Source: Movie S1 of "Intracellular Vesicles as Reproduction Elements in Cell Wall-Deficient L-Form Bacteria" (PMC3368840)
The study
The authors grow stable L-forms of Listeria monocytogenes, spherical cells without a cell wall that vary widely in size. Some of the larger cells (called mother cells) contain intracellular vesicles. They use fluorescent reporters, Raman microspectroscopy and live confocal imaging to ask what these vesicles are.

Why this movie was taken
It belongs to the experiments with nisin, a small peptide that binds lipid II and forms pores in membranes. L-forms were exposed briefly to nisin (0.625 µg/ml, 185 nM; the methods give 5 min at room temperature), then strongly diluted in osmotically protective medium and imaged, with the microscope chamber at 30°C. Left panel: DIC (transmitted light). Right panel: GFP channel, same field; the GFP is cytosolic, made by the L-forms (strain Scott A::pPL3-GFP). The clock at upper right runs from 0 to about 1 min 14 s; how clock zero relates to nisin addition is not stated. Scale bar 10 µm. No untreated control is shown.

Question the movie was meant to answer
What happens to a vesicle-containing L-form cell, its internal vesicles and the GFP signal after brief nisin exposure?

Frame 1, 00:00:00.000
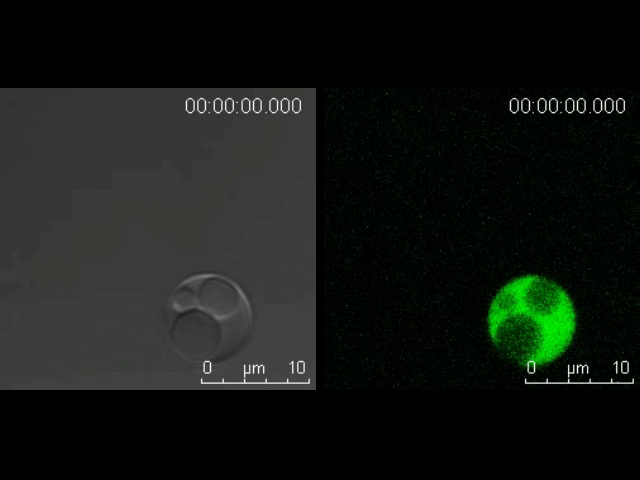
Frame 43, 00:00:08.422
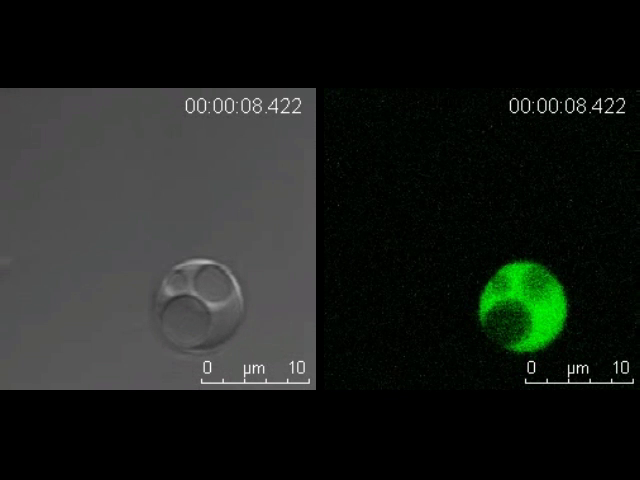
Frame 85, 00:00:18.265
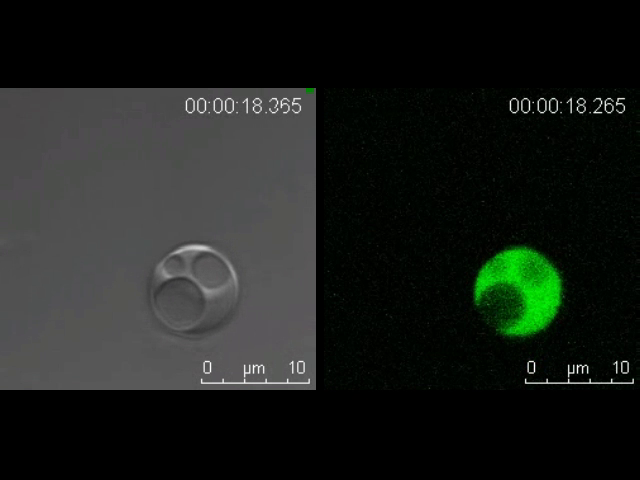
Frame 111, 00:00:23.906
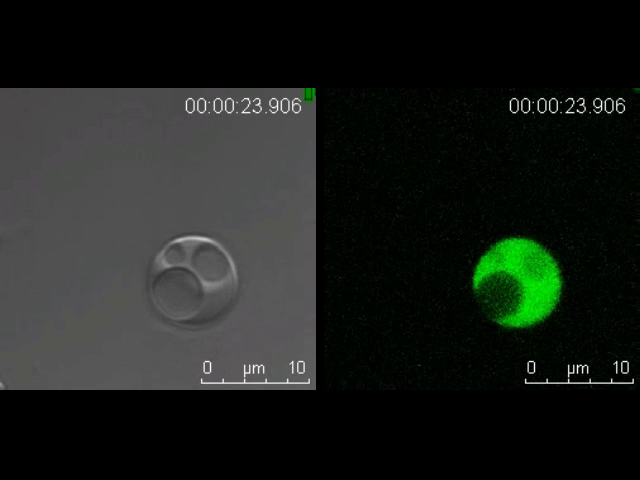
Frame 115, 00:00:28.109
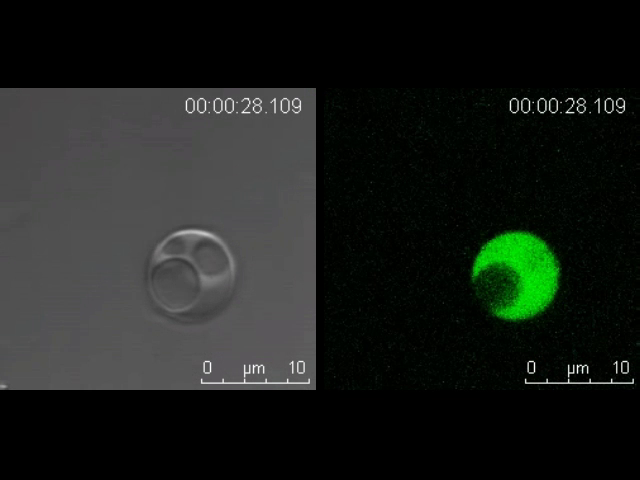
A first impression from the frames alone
The largest vesicle stays against the outer membrane, and a granule appears on that side after lysis. No GFP-filled cytoplasm is resolved between the largest vesicle and the mother's membrane for most of the intact period, even while the cell rolls. No distinct granule is evident on the released vesicle at 51.984 s, but by 54.812 s a bright DIC granule sits on the side that had faced the outer membrane. One reading is that the two bilayers adhered, or shared a neck left from invagination, and the torn outer membrane retracted onto that anchor and crumpled. A neck to the outside would also explain a lumen of external-like fluid. This is inference: a gap below optical resolution and incidental debris are alternatives.

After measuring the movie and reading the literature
Clump left where an inner vesicle touched
In the one burst wall-less Listeria cell filmed, a bright clump sat on the largest inner vesicle, on the side that had touched the outer membrane; it may be leftover membrane or lipid, but all three inner vesicles seemed to touch that membrane and only one of the two seen afterwards carried a clump, so touching alone does not explain it.

The evidence is one wall-less Listeria cell bursting once. No membrane label exists and no second movie can be opened, so what the granule is made of, and whether two membranes were bonded, cannot be tested here.

Before bursting, the cell holds a large, a medium and a small vesicle. The large one touches the outer membrane within optical resolution: circle fits give no positive gap from about frame 46 on, and simulated cells show that a cytoplasmic layer of 0.1-0.2 um would have left a visible rim. The contact turns with the rolling cell. But this contact is not special. In eight frames fitted with three circles, all three vesicles reach the membrane, the small one least securely measured, and the paper's figures show many others doing so. Crowding might hold them there, given their size after release, but before lysis the large and medium vesicles were 9-12 px apart in the imaged plane, so crowding is not shown either.

After bursting, one of the two visible vesicles, the large one, carries a bright granule. It averages 207 deg against a last contact angle of about 190 deg and is well above the opposite side. The first reader's timing is wrong: a patch is already there at 51.984 s, while the ghost is still extended, as Fig 6B shows. It then reaches outside the rim by 54.8 s. Frames 235-240 are a misplaced duplicate.

My best explanation, at about 45%, is mother membrane condensing on that side. The rim was not bright before, and GFP spills out mostly on the other side, as if the opening was there (inference). Against it: the patch precedes full retraction, the granule is about 17 deg off the contact axis, and the medium vesicle has none. A lipid deposit already present is a close rival at about 30%. The paper reports deposits beside young vesicles, and the second cell in Fig 6C has a clump before lysis.

An open neck at release is unlikely, because the vesicle loses no measurable GFP-channel signal in about 20 s. A closed scar remains possible. Invagination vesicles holding outside fluid were later proposed in Listeria L-forms and shown with dextran in another L-form.

Verdict: contact and side confirmed in one cell, timing wrong, contact neither specific nor sufficient, adhesion undecided.

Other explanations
1) Lipid deposit present before lysis, about 30%. For: the paper's dye images and model put phospholipid accumulations on the mother membrane beside vesicles (Fig 2); Fig 6C has such a clump before and after lysis; the patch is there in the first post-lysis image. It would also explain why only 1 of 2 released vesicles has a clump. Against: contact rim not bright in focus before lysis; only a faint interior patch from frame 208.
2) Adhesion or hemifusion anchoring the torn membrane, about 12%. For: fitted gap slightly negative; clump stays with the vesicle over 20 s. Against: negative gaps also occur for the other vesicles, so this is not specific and may be fit bias; 1 of 2 released vesicles lacks a clump; cohesion after lysis does not show an earlier bond.
3) Open neck at release, under 5%. Large-vesicle GFP-channel excess over background is 10-16 levels with slope +0.10 +/- 0.06 per s over about 20 s: no loss. An open neck tens of nm wide should drain within seconds (inference). A closed scar is not excluded.
4) Incidental debris, about 10%. Particles drift through the field; arrival on that side by the first post-lysis image would be a coincidence, but n = 1.
Separate question, why the vesicle stays at the membrane: crowding. Released radii of 23-24 and 19 px nearly fill the mother diameter of 85-87 px, which favours it. Against it, the in-plane fit before lysis gives a medium radius of 15-17 px and 9-12 px between the two vesicles, so in that plane they are not pressed together; the medium one is cut off-centre, so its true size is uncertain. Crowding is possible, not shown.

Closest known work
Nearest: PMC3368840 (source; opened): the same event in Fig 6B and lipid deposits at vesicle-membrane contacts in Fig 2. PMC5123018 (Studer 2016; opened): Listeria L-forms, primary vesicles proposed to arise by invagination, pinch off and hold extracellular fluid; this covers the external-fluid idea; the passages read have no clump on a released vesicle. PMC9500057 (Kitasatospora L-forms; passages read): invagination vesicles take up dextran, with membrane-impermeable dye and cryo-FIB-SEM; different organism, no lysis anchoring in the passages read. PMC8188222 (abstract only, not opened): porated giant vesicles collapse into tubular structures. PMC12085569 (abstract only, not opened): hemifusomes with lipid droplets in mammalian cells; a resemblance only. Left as new: in 1 cell, the position and early timing of the clump relative to the former contact.

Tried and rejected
Failed measurements: a check printed nothing; a check fits diverged after mid-movie; a check circle search locked on the crop edge and is discarded; a check circle at frame 326 is visibly off and its granule offset is not used. Replaced by checks. Rejected: no bright patch at 51.984 s. Rejected: open neck at release. Weakened on recheck: crowding as the cause of contact (a check shows 9-12 px between the two vesicles in plane), and adhesion (contact is shared by 3 of 3 vesicles). Five literature searches for related ideas showed no report of burst L-form membrane anchored to a released vesicle; the search covers titles and abstracts only.

